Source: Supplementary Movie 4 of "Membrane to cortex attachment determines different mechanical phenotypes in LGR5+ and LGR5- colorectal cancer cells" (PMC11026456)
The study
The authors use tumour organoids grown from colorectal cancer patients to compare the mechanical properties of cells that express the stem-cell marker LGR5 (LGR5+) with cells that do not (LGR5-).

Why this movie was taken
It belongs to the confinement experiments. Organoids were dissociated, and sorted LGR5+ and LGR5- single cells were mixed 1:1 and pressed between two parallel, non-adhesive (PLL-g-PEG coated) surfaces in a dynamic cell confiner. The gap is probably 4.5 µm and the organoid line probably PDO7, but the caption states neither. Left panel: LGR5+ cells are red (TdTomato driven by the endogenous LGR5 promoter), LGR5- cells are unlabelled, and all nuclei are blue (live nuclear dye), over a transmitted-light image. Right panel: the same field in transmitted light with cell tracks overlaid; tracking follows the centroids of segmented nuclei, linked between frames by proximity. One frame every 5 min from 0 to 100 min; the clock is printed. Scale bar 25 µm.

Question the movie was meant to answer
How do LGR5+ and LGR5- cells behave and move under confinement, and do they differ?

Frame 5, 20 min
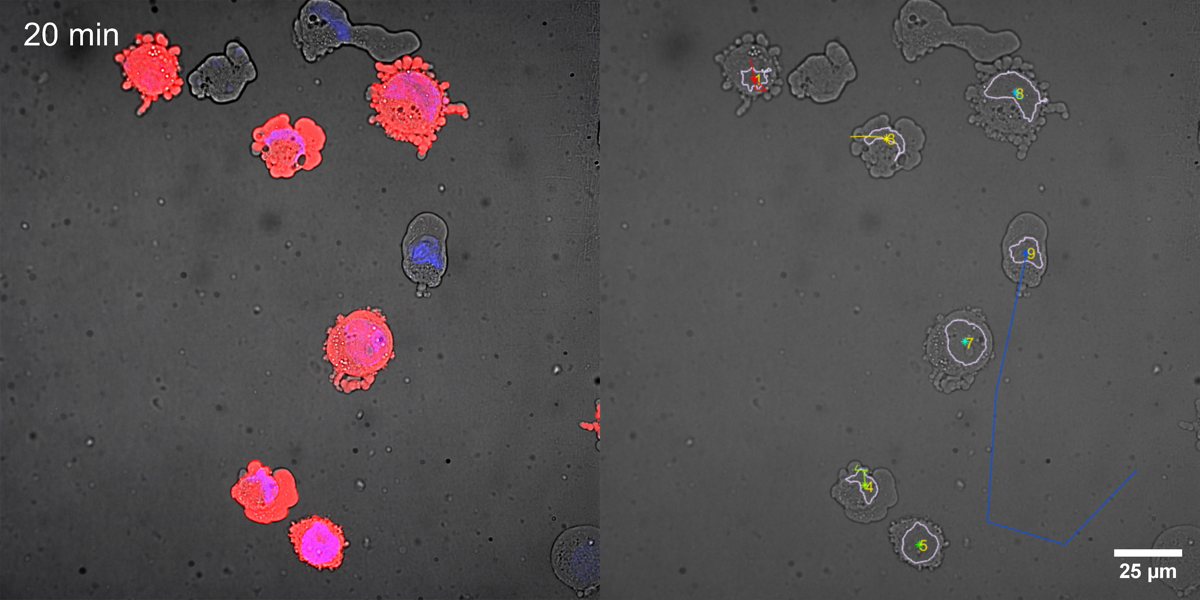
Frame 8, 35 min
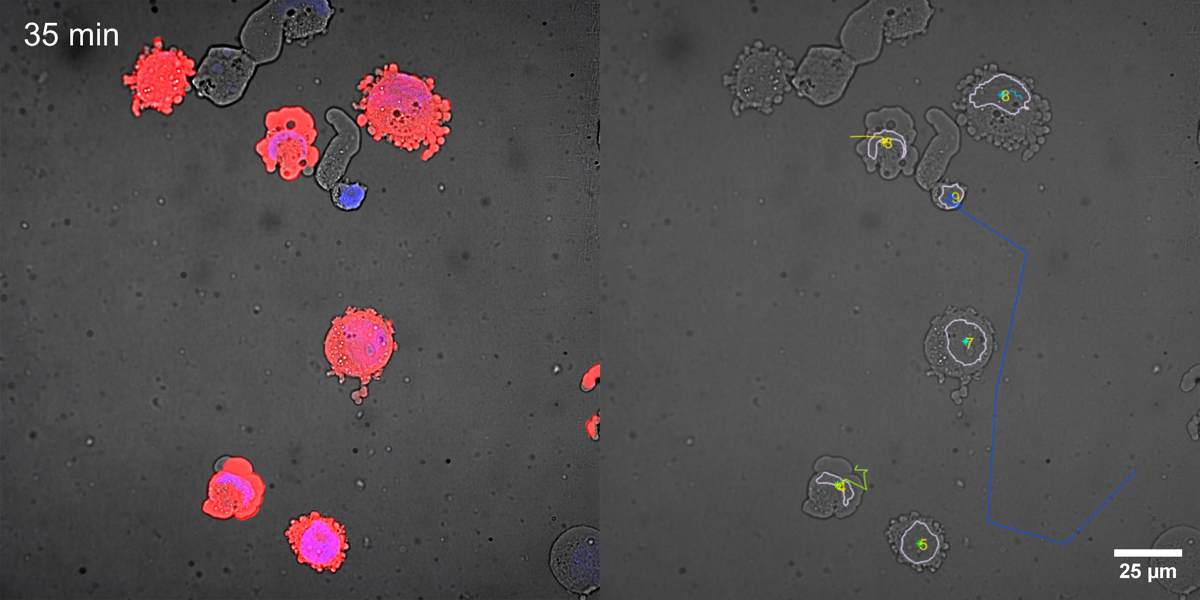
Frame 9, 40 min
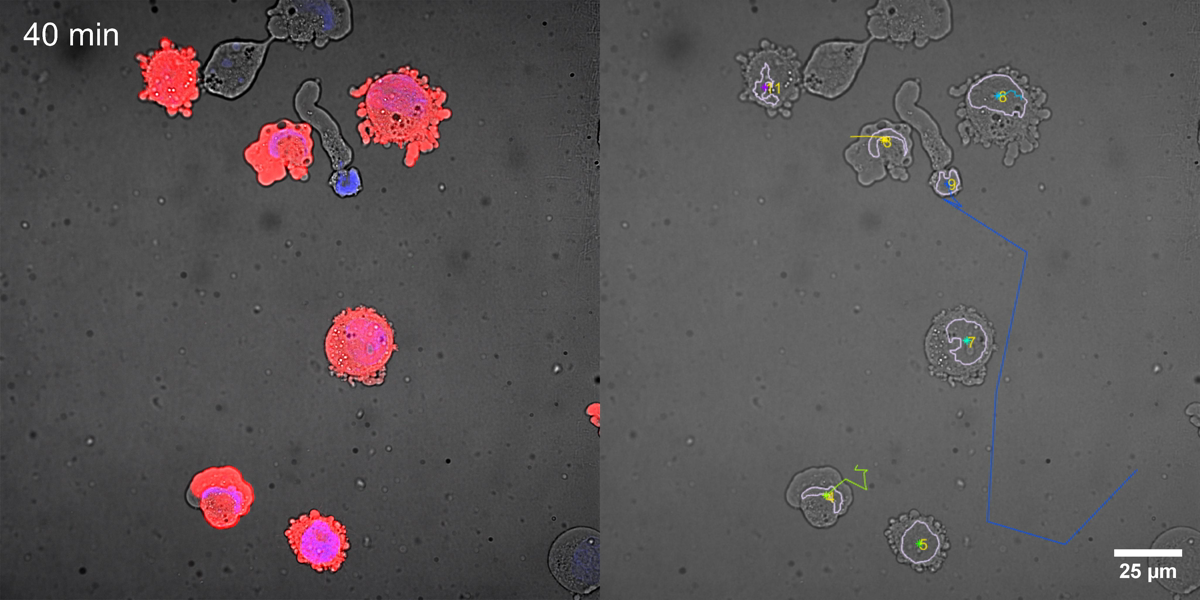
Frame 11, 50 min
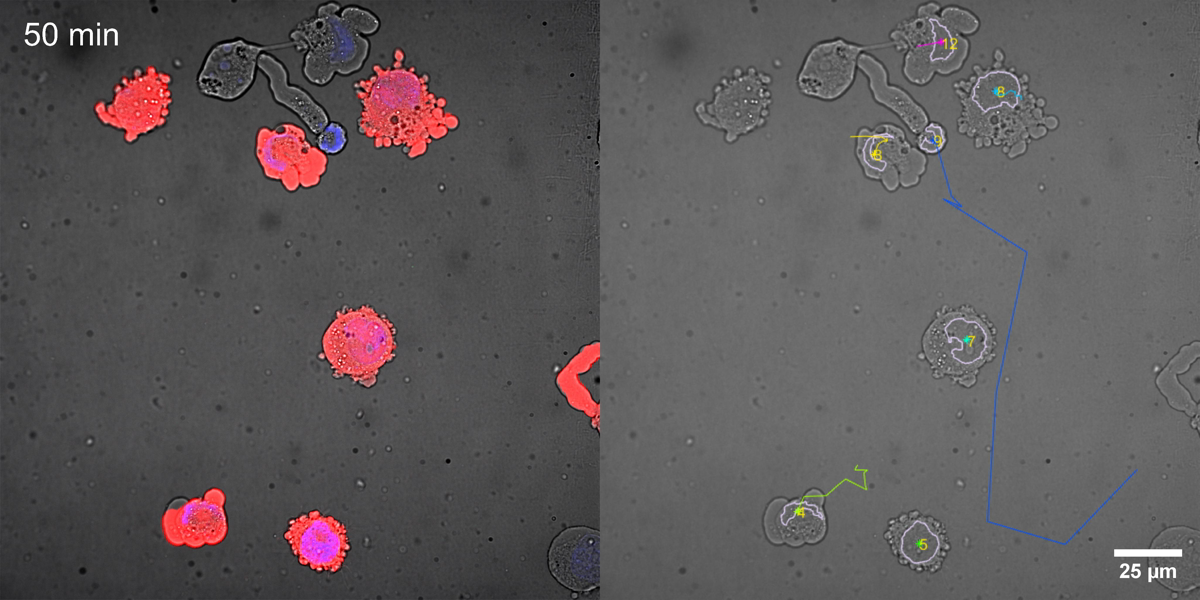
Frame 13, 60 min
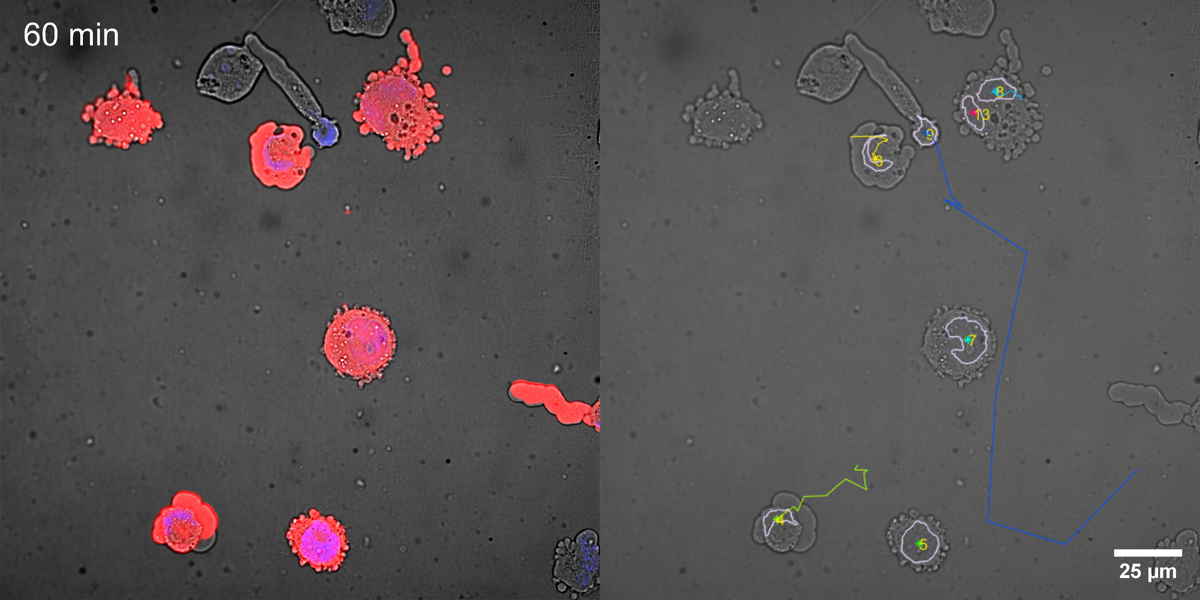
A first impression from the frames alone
Cell contents appear to turn in the same rotational sense in two non-migrating LGR5+ cells. In track 3 the crescent nucleus wraps a round granular core. It lies mainly at the pole facing the top-edge cells early on (0-20 min), moves to the flank by about 30-50 min, and lies toward the opposite pole in several frames from 65 min. In track 8 the nucleus and the granular, vacuole-rich region exchange orientation in the same sense, mostly between 40 and 75 min. Both turns look anticlockwise as displayed. Track 7 shows no obvious turn. The notes read these cells as blebbing in place with pushes cancelling, but an unbalanced tangential cortical flow could turn the contents without moving the cell. Chiral actomyosin flows are known in other systems. A shared handedness here is only a guess from two cells, and random reorientation could give it by chance.

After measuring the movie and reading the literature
Squeezed tumour cells turn their contents, either way
In two squeezed colorectal cancer cells the nucleus turned together with the neighbouring cell contents by roughly 90 to 180 degrees in about an hour, but the nuclei of other cells in the same set of films turned the opposite way or wobbled, so there is no evidence of a shared handedness.

What drives the turning could not be tested: cortex and myosin are unlabelled and frames are 5 min apart. The bleb-axis test, the one mechanistic test possible, was positive in 1 of 4 usable cells. The rest concerns what is seen.

Squeezed between two non-adhesive plates, these tumour cells bleb, and the source paper scores how far their nuclei travel. The first reader saw the contents of two LGR5+ cells turn. That is real, in 2 of 2 cells tested. In track 3 the crescent nucleus points up for 25 min, swings through left to down by 65 min, and stops: eight of eight steps anticlockwise, +179° by crescent fit and +140° by registration. The granular core alone gives +128°, and in the cleanest window, 25-50 min, +88° against +96° for the nucleus. In track 8 the nuclear vector turns +154°. Independent texture registration from 30 min gives +90° against +100° for the nucleus, mostly at 40-75 min as the reader said. Two other blebbing cells register about zero, synthetic turns are recovered and the stage is still. Both bodies do drift about 10 µm.

The proposed shared handedness is not supported. Two of two the same way is a coin toss. Of six turning or wandering cells, three have anticlockwise net change and three clockwise. One LGR5- cell in Movie 3 goes +93° and then about 250° clockwise, plain to the eye. So nuclear turning is neither one-handed nor limited to LGR5+ cells. A caution cuts the other way: none of the three clockwise cells is more persistent than sign-flipped steps (p 0.11, 0.19, 0.73), nor is the third anticlockwise one (0.54). Only the two pre-selected cells pass (0.04, 0.014). In Movies 3 and 5 only nuclei were measured, so whether other contents follow there is unknown.

My preferred account, at about 55%, is two-way turning from uneven bleb and cortex activity. Neighbour contact is a live alternative: track 3 turns just while another cell lies alongside. Random reorientation is another for the less persistent cells.

Figs 2 and 5, the text, the review file and the supplement text and legends do not report it; supplementary figure images were not viewed. The nearest paper opened shows adherent single Caco-2 cells whose nucleus and cytoplasm always turn clockwise, driven by actomyosin. What remains is a small, two-way relative in non-adherent cells. Imaging every 30 s or faster with labelled actin and myosin, and nuclear angle beside bleb angle in many cells, would settle cause and sense.

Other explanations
1. Fixed-hand chiral torque (about 7%). For: both focal cells turn anticlockwise; adherent single Caco-2 cells show one-handed nuclear rotation (PMC12387757). Against: 3 of 6 cells have clockwise net, although none of those three is significantly persistent; two of two the same way has chance 0.5. Image mirroring is unknown.

2. Tangential cortical flow without fixed hand: one possible mechanism inside the best explanation. For: body texture turns with the nucleus in track 8. Against: never imaged; cannot tell.

3. Drag from touching neighbours (about 18%). For: track 3 turns at 25-65 min, while LGR5- track 9 lies beside it; track 8 lies near the top-edge cells. Against: Movie 5 a turns -78° in its first 30 min with its body clear of the neighbour's body, though blebs come near. Not quantified.

4. Undirected random reorientation (about 17%). For: 4 of 6 cells are no more persistent than sign-flipped steps. Against: eight of eight same-sense steps in track 3, steady angle in track 8; weakened by selection.

5. Nuclear reshaping only (under 3% for tracks 3 and 8). Against: core and texture turn too. Not excluded for the cells of Movies 3 and 5, where contents were not measured.

6. Drift, splice or tracking artefact (under 2%). Against: checks.

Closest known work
NEAREST OPENED: PMC12387757 (eLife 2025; passages opened). Single Caco-2 colorectal carcinoma cells: nucleus and cytoplasm rotate clockwise from above, no cell counterclockwise, needing actin and myosin II. Same: nucleus and cytoplasm turn together in an isolated colorectal cancer cell. Differs: adherent, spread, fixed hand, followed for hours. Left as new: co-turning in two non-adherent, squeezed, blebbing patient-derived cells, and two-way nuclear turning in the set.

Also opened: PMC4328143 (bleb migration; searched for rotat/spin/circular, no match).

Abstracts only: PMC6803361 (rotational cortical flow in worm embryos compressed between plates; dividing embryos); PMC6237597 (nuclear rotation in Caco-2 layers); PMC4269833 and PMC7394549 (chiral flows in worm embryos); PMC4522647 and PMC8253594 (leader blebs).

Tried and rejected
- Crops in a check were mis-centred and replaced.
- Nuclear offset from whole-cell centroid was noisy for track 3 because blebs pull the mask; replaced by a crescent fit, which reads larger (+179°) than registration (+128 to +140°).
- Automatic concavity angles were unreliable in Movie 2, in Movie 3 e and f, and in ring-shaped nuclei (Movie 5 b, c, d), and were not scored.
- Bleb-axis coupling: positive in 1 of 4 usable cells.
- My earlier statement that track 8 did not turn mostly at 40-75 min is withdrawn: the texture supports the reader's timing.
- Searches for rotating blebs, circus movements and spinning confined cells found no direct match; older papers were not reachable, so absence is weak.

